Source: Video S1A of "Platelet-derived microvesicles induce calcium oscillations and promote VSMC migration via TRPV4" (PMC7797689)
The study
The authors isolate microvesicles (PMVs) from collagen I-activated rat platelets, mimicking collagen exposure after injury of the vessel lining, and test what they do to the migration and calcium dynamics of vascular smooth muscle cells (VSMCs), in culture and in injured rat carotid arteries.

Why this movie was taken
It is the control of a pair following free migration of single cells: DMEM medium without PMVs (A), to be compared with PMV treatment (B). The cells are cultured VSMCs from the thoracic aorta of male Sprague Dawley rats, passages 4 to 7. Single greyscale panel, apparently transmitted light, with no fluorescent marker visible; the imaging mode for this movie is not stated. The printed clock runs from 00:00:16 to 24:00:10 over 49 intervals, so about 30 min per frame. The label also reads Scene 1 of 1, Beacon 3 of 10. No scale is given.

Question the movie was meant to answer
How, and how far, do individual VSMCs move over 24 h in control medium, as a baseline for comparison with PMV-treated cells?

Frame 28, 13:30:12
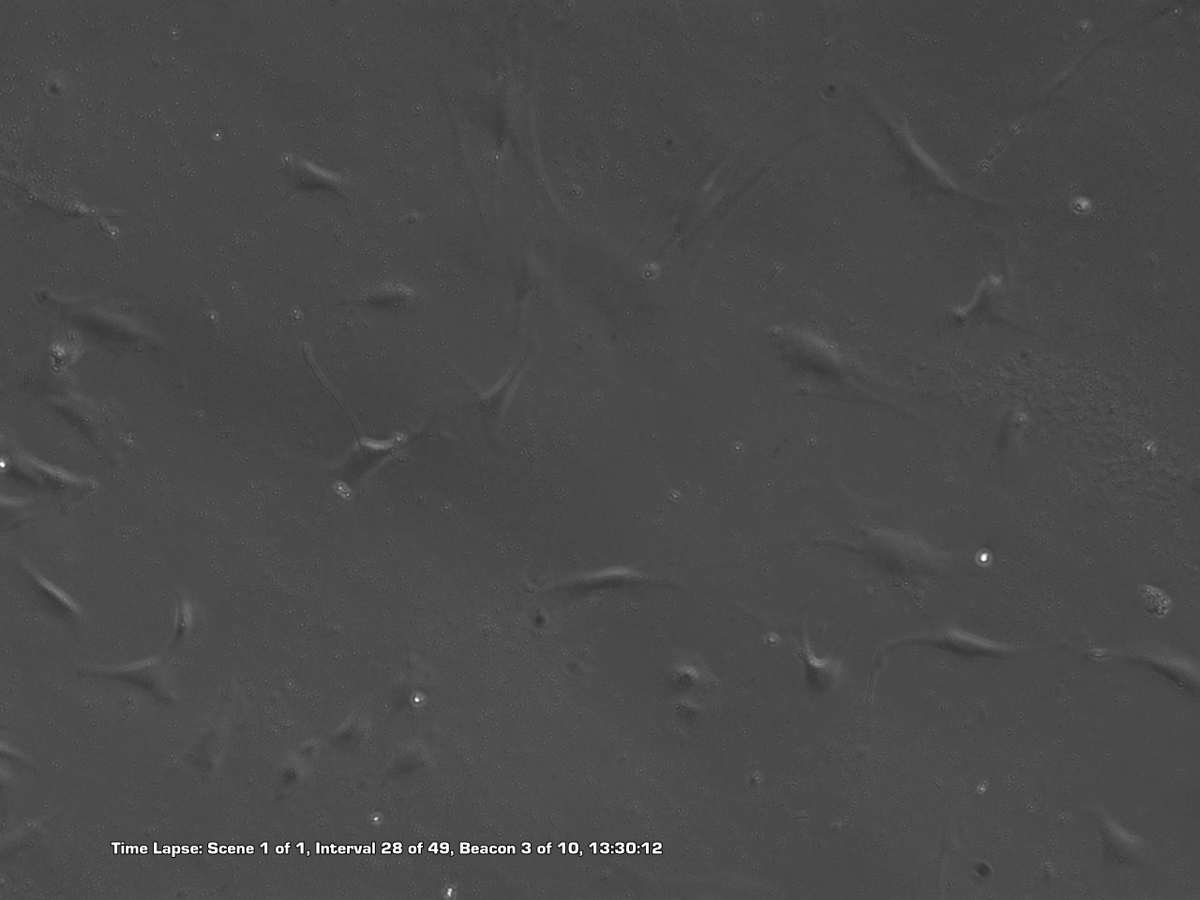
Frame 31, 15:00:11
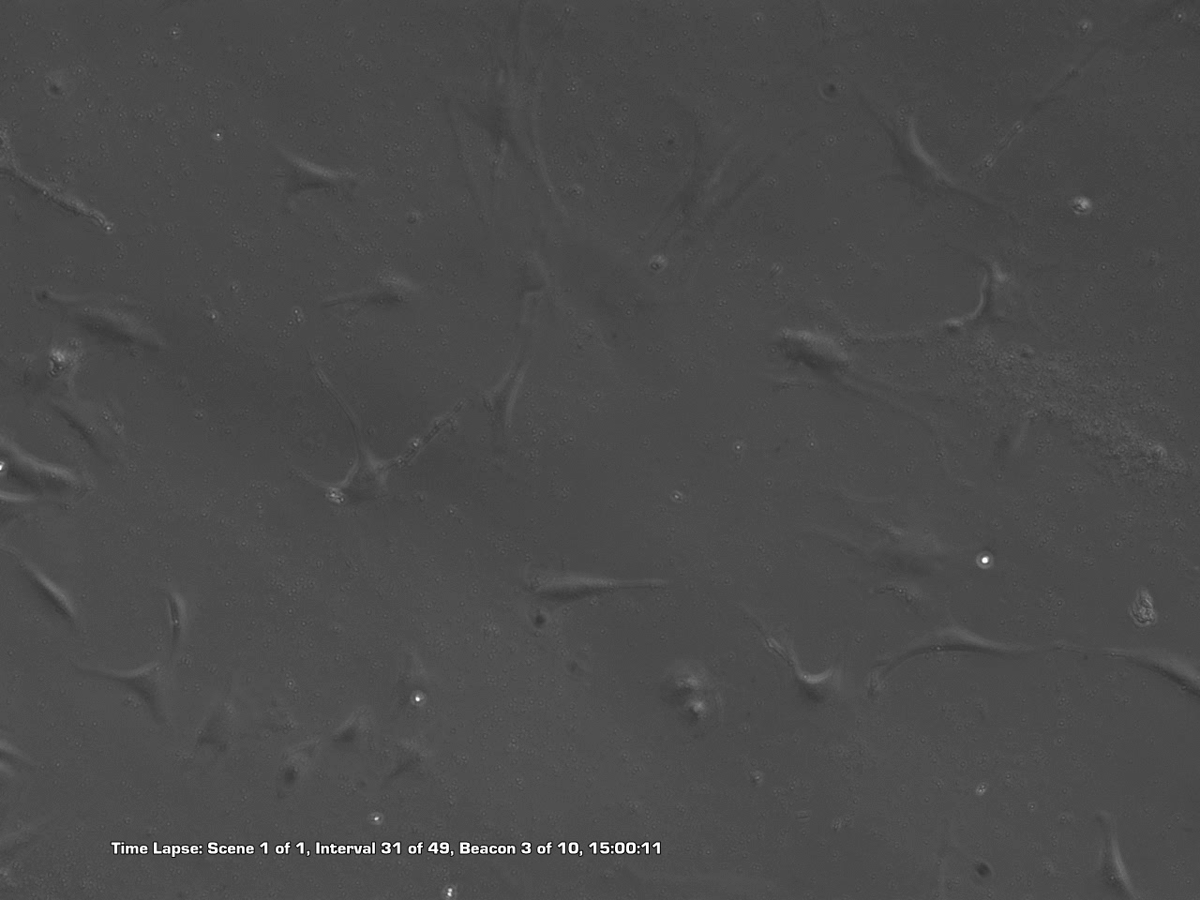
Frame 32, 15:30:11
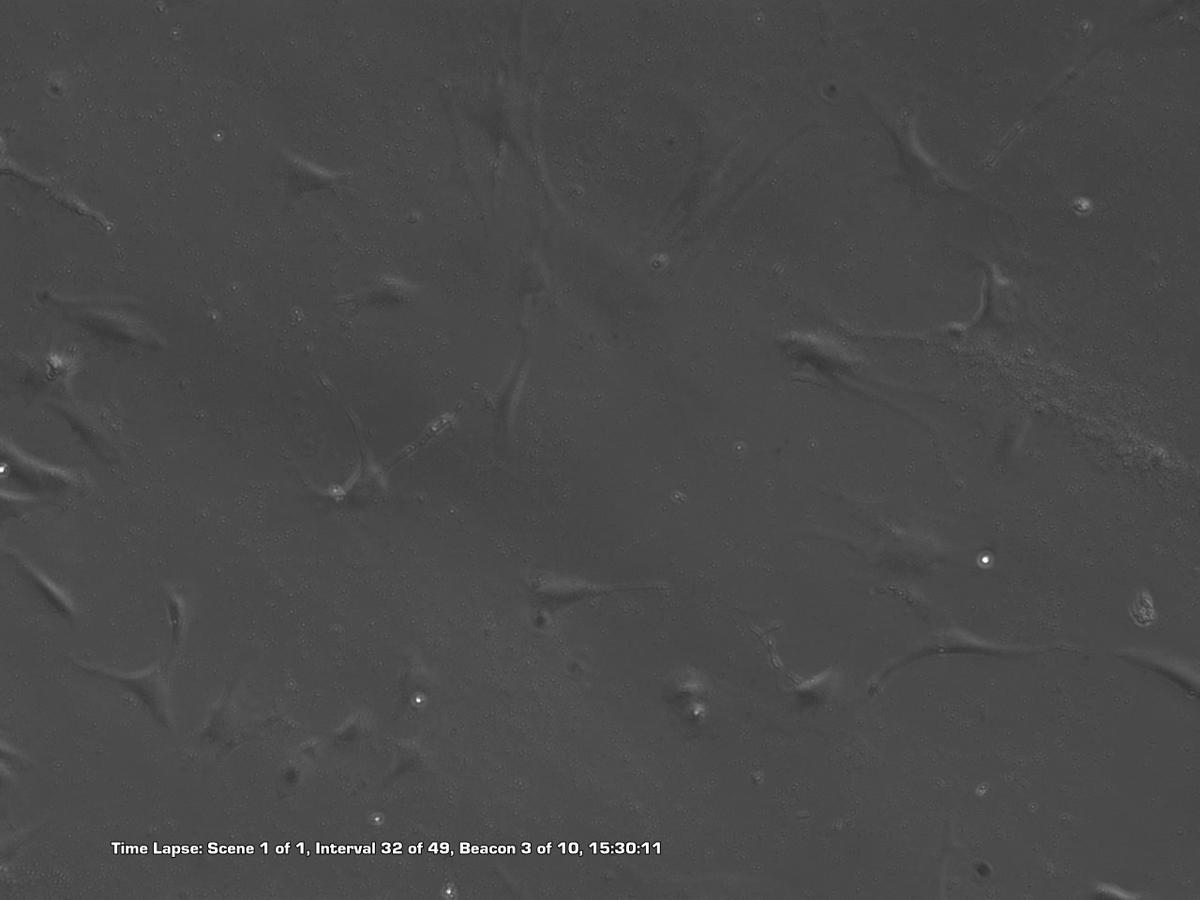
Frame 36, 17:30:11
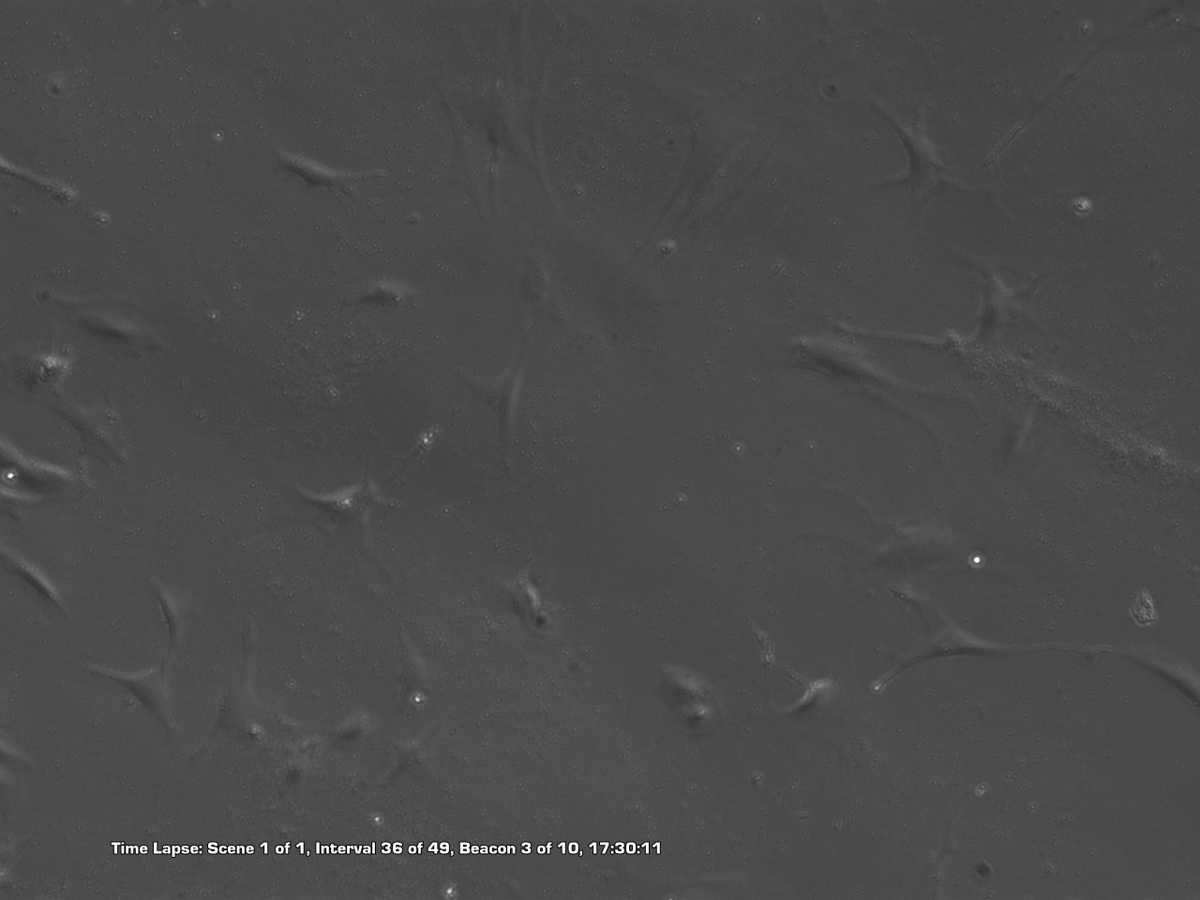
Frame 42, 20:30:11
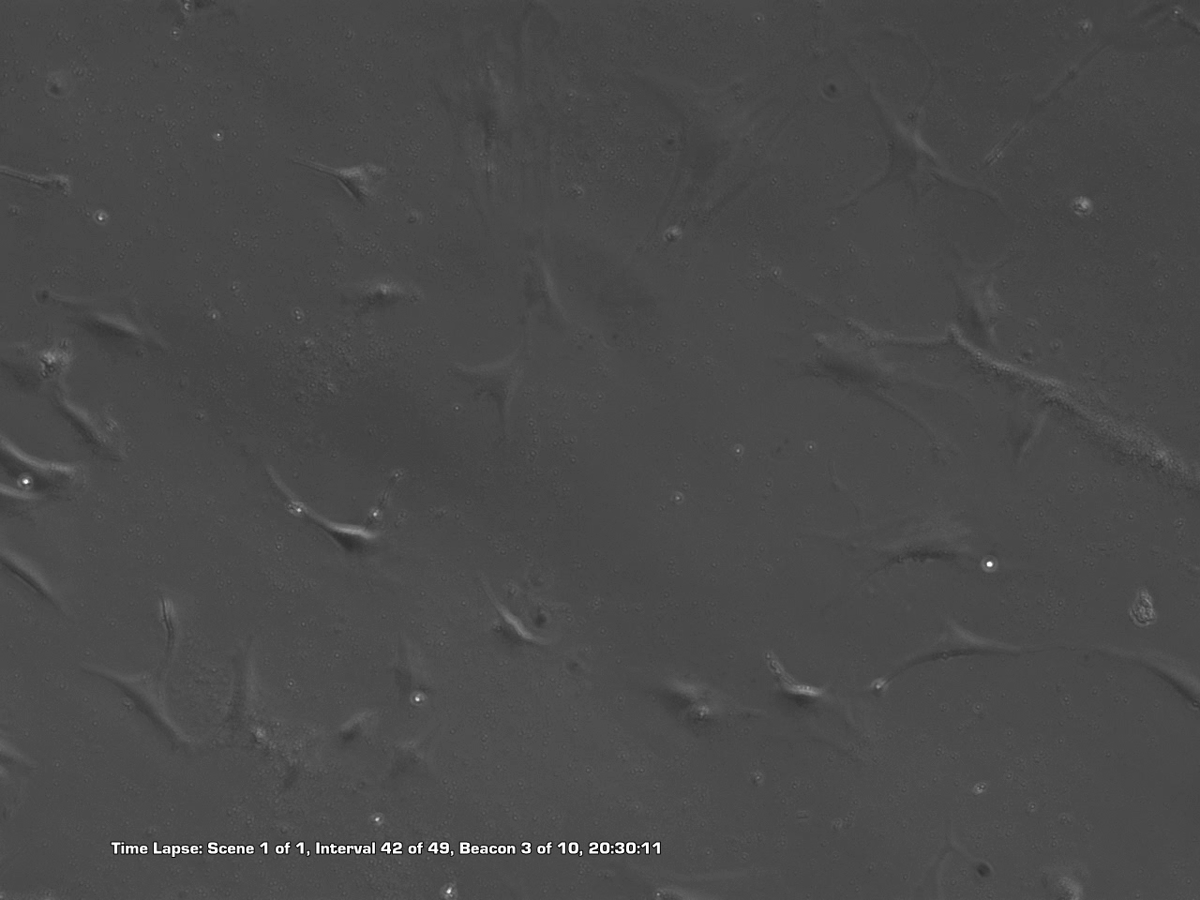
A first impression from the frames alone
A broad granular carpet is drawn into a cord ending at a VSMC. Seen: fine granules become dense beside the angular cell between 12:30 and 13:00, over an area larger than several cells. They draw together into a strip by 15:00, and by about 21:00 into a narrow cord that joins the angular cell and reaches the right border through 24:00. The cord lies roughly in line with the process linking the angular and oval cells. Known: cells remodel fibronectin and other matrix by traction. Inference: the cells may be gathering a particle-laden matrix film into a load-bearing cable. A very thin, nearly invisible cell or cytoplasmic sheet that contracts would look similar. This is the largest organised change in the field and a migration assay is not designed to read it.

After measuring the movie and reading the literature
Grainy patch narrows into cord beside cell
In one dish of artery muscle cells, one large grainy patch became visible within half an hour and then narrowed over about ten hours into a thick cord joined to a cell, while many of the specks lying on the dish beneath it stayed where they were.

What cannot be settled here comes first. There is no stain, no cell-free well, no force test and no view past the right border, so the material and the cause of this event are untested.

The event itself is real, and it is one event. Beside an angular smooth muscle cell a granular patch becomes visible between 12:30 and 13:00, covers about 24,000 px2 by 14:00, and narrows from about 108 to about 48 px, ending as a raised cord that joins the cell and leaves the frame at the right. Texture in a fixed box jumps from 1.06 to 1.46 in one interval without a rise in the control box. Two other control boxes dipped briefly. Three smaller patches appear later in the same field; none of them became such a cord.

The patch is not simply the specks on the dish raked together. Where it has passed, 10 of 23 specks are recovered in place at the end, within the 34-57% of unswept areas and above the 0-6% of shifted patches. That excludes wholesale sweeping, not the loss of some specks. One debris clump, still for hours, starts to move as the patch appears. It moves along the cord toward the right border, not across it, so the pull may come from off-screen. Flow inside the patch was mixed, and total texture falls later.

I favour a thin extracellular film that loosens or is pulled and narrows into a cord (about 50%): it becomes visible over more than 200 px without an advancing edge, and other patches form. A single huge thin cell with its body off-screen is a serious rival (about 30%): the cord looks like a cell process, and an object sits at the border where it leaves. A sheet settling from the medium is third. A neighbouring cell drew in just before 2 of 4 patches, but no base rate was counted. Fibronectin, tension and load-bearing remain inference.

The PMV movie shows no such patch, but has few specks: 0 of 1, weak. The paper plots only migration distance (Fig S2B), and nothing I read there mentions the layer. Fibroblasts towing fibronectin (PMC4799373) is the nearest opened result; only the setting would be new.

A side point: specks abound in the DMEM-labelled field and are scarce in the PMV one, whose cells also change less. One field each cannot show mislabelling.

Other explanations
1) One very large, ultra-thin cell, body beyond the right border, that turns granular and retracts: about 30%, raised because the debris clump moved toward that border. For: smooth, phase-bright cord; dark object at the border near (1197, 490). Against: no outline or nucleus before onset, though the nucleus could be out of frame; further patches elsewhere.
2) A sheet of protein or particles settling from the medium and caught by cells: about 12%. For: sudden appearance, specks beneath undisturbed. Against: the clump, in place for hours, moves as the layer appears; patches lie beside cells. The defocus test was uninformative.
3) Focus, drift, compression or spliced frames: under 5%; most control boxes do not change, with the two dips listed above.
Separate question, origin of the granules: specks are common in the field labelled DMEM and scarce in the one labelled PMV, and cell-scale correlation falls faster in 1A than 1B (lag 8: 0.42 against 0.59), opposite to Fig S2B. Swapped files would fit, but this is one field each, at different cell density and coding, with no cell tracking: about 10%.

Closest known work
Nearest: PMC4799373 (opened, passages): fibroblasts tow and assemble fibronectin into thickening strands. Same: matrix is moved and thickened by cells over hours. Differs: 3D collagen microtissue with labelled fibronectin.
PMC6759523 (opened, passages): GFP-collagen networks condense over time in bone cultures. Differs: dense, mineralising culture over days.
PMC5645409 (opened, passages): patterned fibronectin nanofibres contract on release (3.3-fold length, 9-fold width). Differs: cell-free.
PMC12483517 (opened, passages): VSMC vesicles trapped by matrix raise pulling forces; a possible source of granules. Differs: no sheet gathering in the passages read.
PMC2656462 (opened, passages): rat aortic VSMC line deposits protein within 40 um of cell edges in 24 h. Differs: no retraction.
PMC3741624 (search abstract only): stem cells harvest plasma fibronectin and pull on fibrils.
Left as new: only the setting, one unlabelled granular layer narrowing to a cord among sparse, serum-deprived VSMCs, and only if it is extracellular.

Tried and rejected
Drift, focus or compression step: rejected on most control boxes. Wholesale sweeping of the specks on the dish: rejected, n=23, one patch. Flow measurement: too few matches at 30 min to show convergence, sign mixed below the axis. Defocus test by autocorrelation: uninformative, control changes alike. Search for a pre-existing large outline: none seen, but the right end is out of frame. Patch detector: main, second and fourth patches give jumps of 29-38 peaks per box; the third was not among its top eight and rests on sight and a local SD rise (1.72 to 2.09, frames 34-35). 1B gives at most 19.5, near moving cells, with a median of 7 specks against 22-28 in 1A, so its blank result is weak. A check returned nothing and was repeated as a check.

